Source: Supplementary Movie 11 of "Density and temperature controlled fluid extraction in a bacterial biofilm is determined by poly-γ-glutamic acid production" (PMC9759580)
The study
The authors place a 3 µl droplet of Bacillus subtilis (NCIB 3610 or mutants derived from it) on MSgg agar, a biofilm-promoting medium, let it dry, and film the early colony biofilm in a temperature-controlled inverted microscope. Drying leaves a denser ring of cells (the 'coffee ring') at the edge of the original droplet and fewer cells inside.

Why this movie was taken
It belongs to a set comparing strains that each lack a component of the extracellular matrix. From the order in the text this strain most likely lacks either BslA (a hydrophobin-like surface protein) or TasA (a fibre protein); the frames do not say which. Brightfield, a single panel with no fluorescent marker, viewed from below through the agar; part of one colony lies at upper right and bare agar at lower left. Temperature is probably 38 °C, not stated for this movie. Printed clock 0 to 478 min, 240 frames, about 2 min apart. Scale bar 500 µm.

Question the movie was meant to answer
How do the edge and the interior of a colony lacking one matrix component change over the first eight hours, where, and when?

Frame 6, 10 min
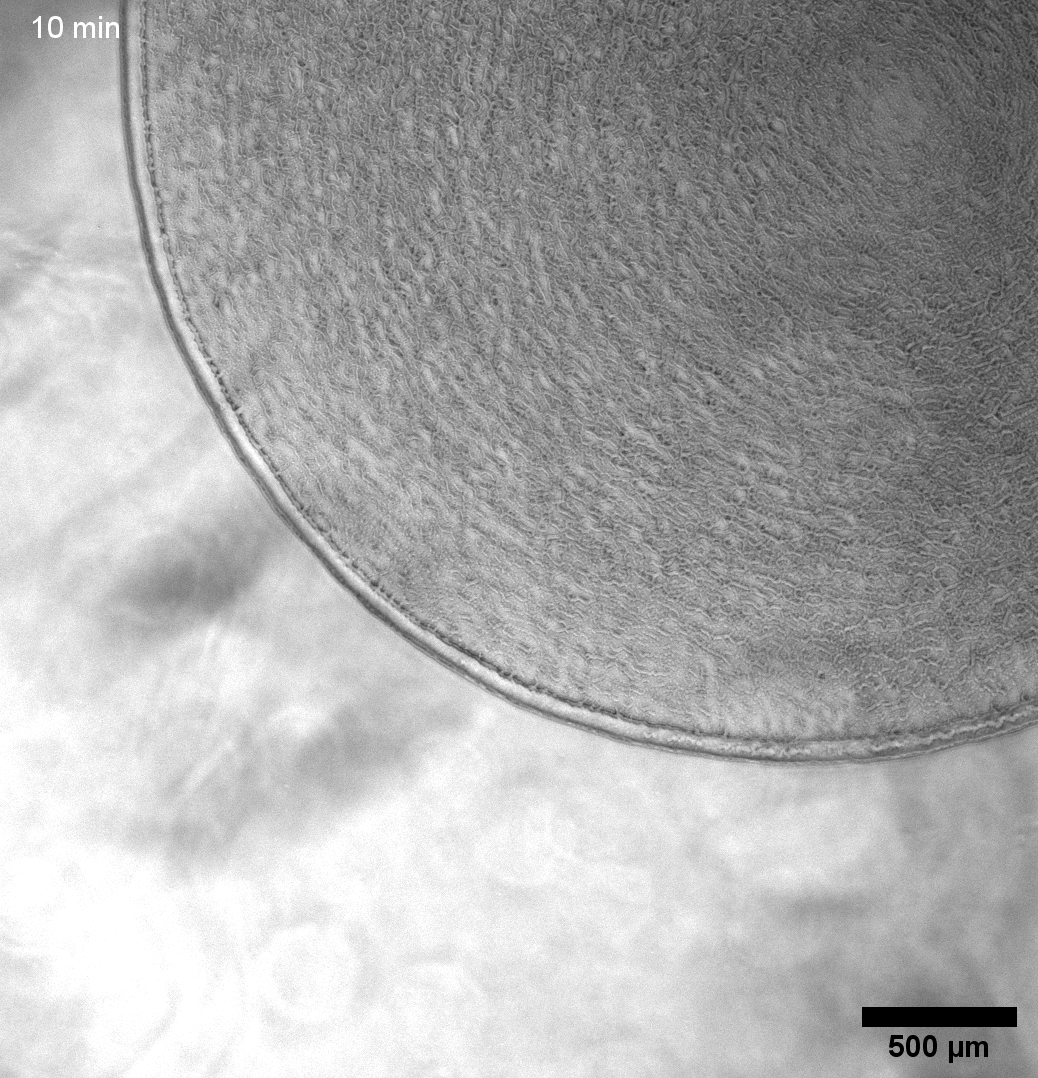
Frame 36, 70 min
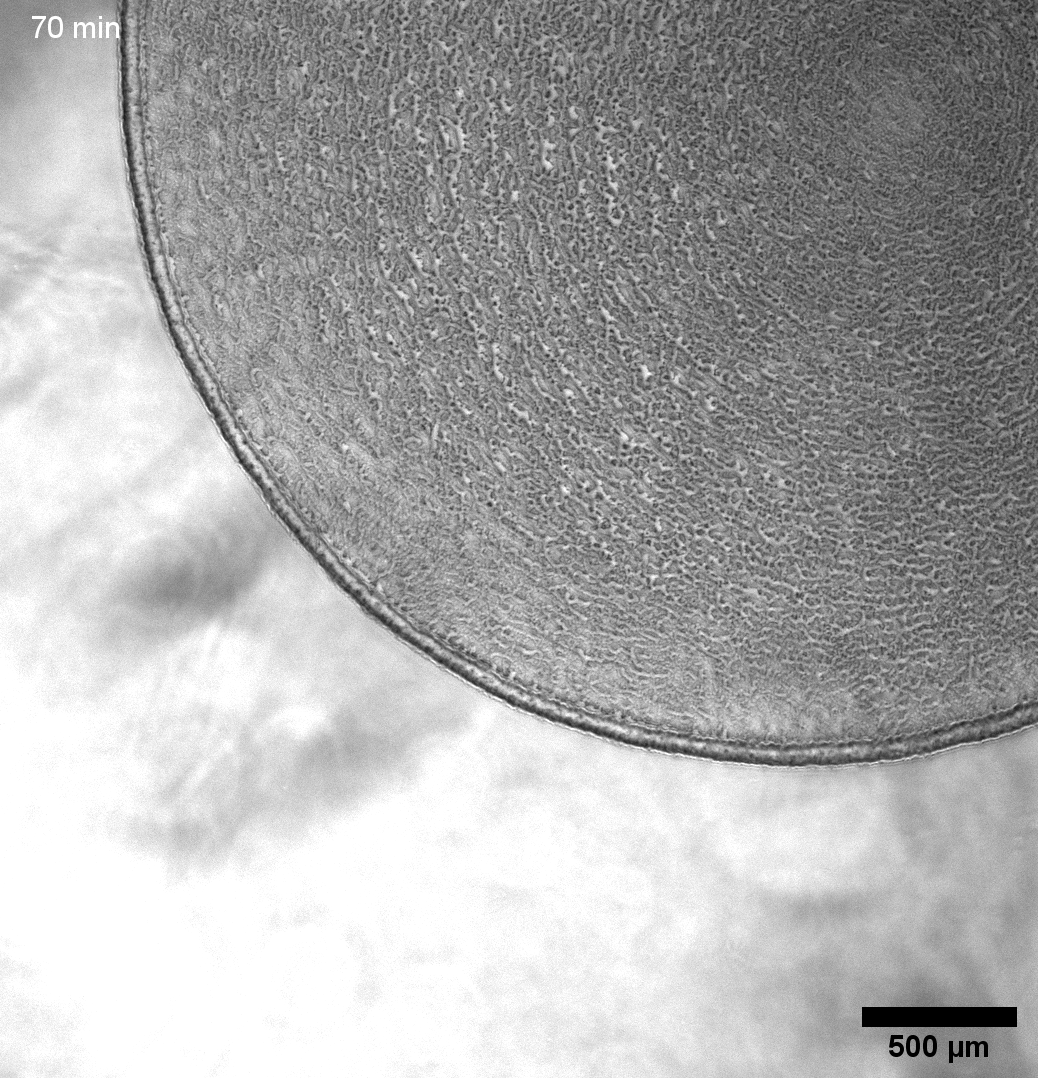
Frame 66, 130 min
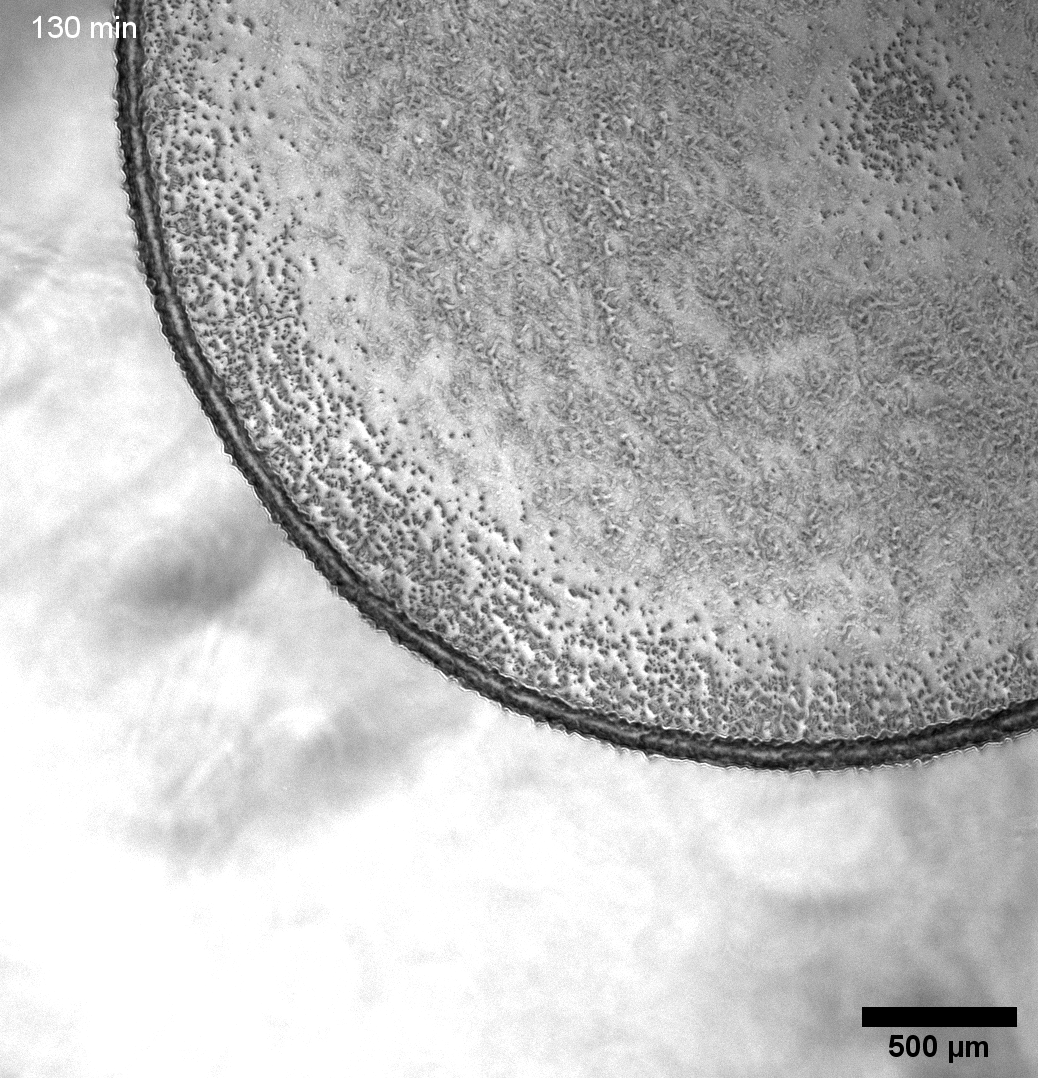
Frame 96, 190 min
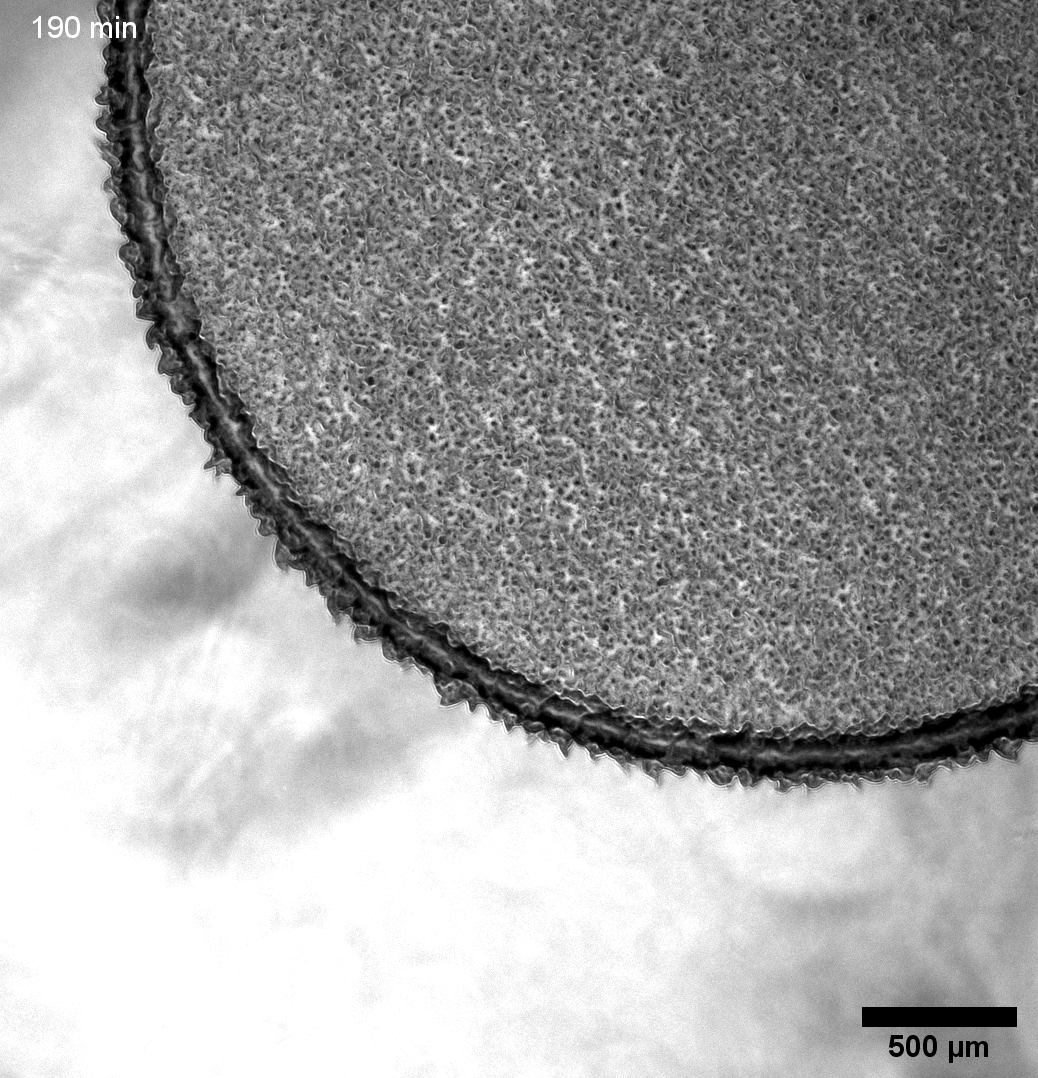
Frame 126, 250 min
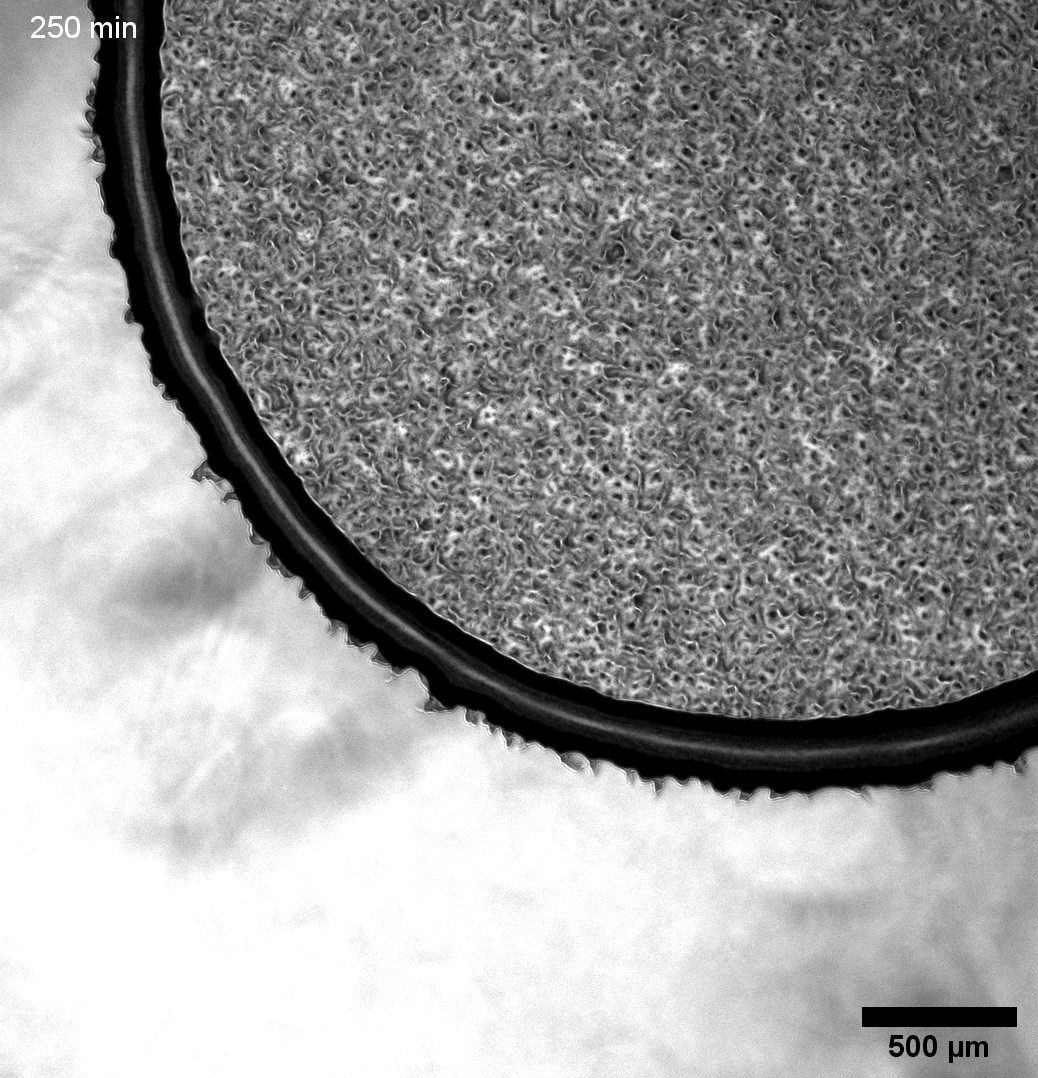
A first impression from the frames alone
The interior reorganises twice in sequence, each time starting at mid-radius, with centre and ring-side belt lagging by about one phase. Seen: the mid-radius mat goes from network to isolated dark spots to a clear smooth sheet by 122 min. It then grows a new network by 150 min, while the ring-side belt and a small central patch still carry the first spots. At 150 min the centre and the belt are clear patches inside an otherwise re-textured mat, so these regions repeat the same sequence later. Established: cell deposition from a dried droplet is radially uneven. Inference: the local starting density or film thickness sets the phase of a shared program (layer filling, or wetting then re-texturing), so the wave is a phase delay and not a travelling signal. The background predicts a ring and a sparser inside, not a mid-radius origin.

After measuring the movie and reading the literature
Colony interior clears and re-textures in cycles
Inside one young Bacillus colony each spot repeatedly turns from grainy to smooth at shrinking intervals, which would fit growing cells completing one, two and then three layers (layers were not counted), and the centre and the belt next to the rim run the same sequence about 10-40 minutes late.

What is missing comes first. No movie here gives layer counts, height, an independent doubling time or varied inoculum, so the mechanism is inferred. The best timing evidence comes from 2 of 4 drop colonies, one colony each.

Before the rim floods, the inside of this colony, a tasA mutant by Supplementary Fig. 8, goes through a clear sequence. A fine network of cells develops smooth patches; these spread until isolated dark spots remain, and the spots vanish. A new network appears on the smooth sheet and the sequence repeats. So the first reader's observation holds. Mid-radius texture peaks near 104 min, halves by 124, rises by 148 and dips at 162. Clearing near the rim is up to 30 min later; an off-centre patch is 38 min late. Flat agar texture excludes a focus sweep.

Two measurements bear on mechanism. The first-to-second interval is 36-38 min in 12 of 12 radial bins, so late zones run the same sequence with a later start. And the intervals shrink: if cells complete one, two and three layers, the third clearing should come at 1.585 doublings, 60 min. It is found at 60 (58-60), where a fixed period gives 76. The epsA-O colony gives 44 and 68 min, ratio 1.55.

Other results go against a simple account. In bslA the second clearing is at 30 min with the third unresolved, and its centre looks closer to evenly spaced; wild type, which is clumpy, does not resolve a second clearing. In epsA-O the interval varies from 42 to 46 min and a fourth dip in two rings comes slightly early. Mid-radius leads in tasA and bslA, but epsA-O clears rim side first. That suits a pattern inherited from drop drying, but drying was not measured. Early texture over brightness predicts the late rim belt (24 and 32 min against 20 and 28) and correlates at 0.73, yet raw texture gives 0.44 and neither proxy fits the inner zone. Local lag, or liquid filling gaps along with cells, remains possible.

I found no mention of these cycles in the paper's text searched, and its stills of this movie jump from 0 to 186 min; Figs 2-6 and Supp. Fig. 5 were not seen as images. Layering of bacteria on agar is known, and founder density is known to matter. PMC9486643, a related time-lapse study, was not opened. What may be new is the repeated clearing with shrinking intervals as a possible layer clock.

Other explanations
1. Wetting or film thickening re-texturing the mat (about 20%): isolated spots could be air pockets being flooded. For: brightfield cannot separate it, and fluid does enter this system later. Against: no stated reason for intervals shrinking as 1:0.58; the paper's fluid front starts at the rim at about 3 h, while clearing starts mid-radius at about 2 h. Cells and a liquid film may fill gaps together.
2. Same layer sequence with phase set by local lag time rather than density: not excluded, about as compatible as density in the inner zone. Slower growth rate is disfavoured because late and early zones share the interval (12 of 12 bins).
3. Another damped process with a fixed period (about 10%): disfavoured in tasA and epsA-O, not in bslA.
4. Travelling signal (about 5%): against it, a late island, two-way spread, and opposite order in epsA-O; not directly tested.
5. Focus, drift or display artefact (about 2%): agar control flat; phases differ within one frame.

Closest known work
Nearest opened: PMC3498271 (in part): EHEC microcolonies on agar go from confluent monolayer to two and then three layers from the centre, by confocal. Same: sequential layers as cells multiply. Differs: outward growth from one cell, not a pre-seeded drop; no gap-closing cycles or log-spaced timing in the passages read.
PMC9122948 (opened in part): founder density and position govern competition in B. subtilis colony biofilms. Same: founder density matters. Differs: two strains, no layers or phase map.
PMC10444754 (opened in part): coffee-ring and Marangoni flows set initial cell deposition. Same: uneven deposit shapes development. Differs: plasmid spread and sectors.
PMC9486643 (title and opening only; NOT opened): time-lapse of NCIB 3610 colony biofilms from founding cells, the likeliest place for a prior description.
Left as possibly new: repeated brightfield clearings with shrinking intervals and a delay map across a drop deposit. Searches returned nothing closer, but were largely off-topic.

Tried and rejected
Focus or drift artefact. Fixed-period oscillation in tasA: third clearing at +60, not +76. A universal mid-radius origin: epsA-O is rim first. Brightness as density proxy: correlations change sign with radius, illumination-dominated. Raw SD as proxy: weak. Early texture growth as an independent doubling time: 62-66 min, not 38, and depends on an unknown texture-density relation. Spin-coat movies as a no-gradient control: stripes of uneven density, no clock, no clear sheet; inconclusive. Interval test in bslA and wild type: too smeared by clumps, and what bslA gives does not match.

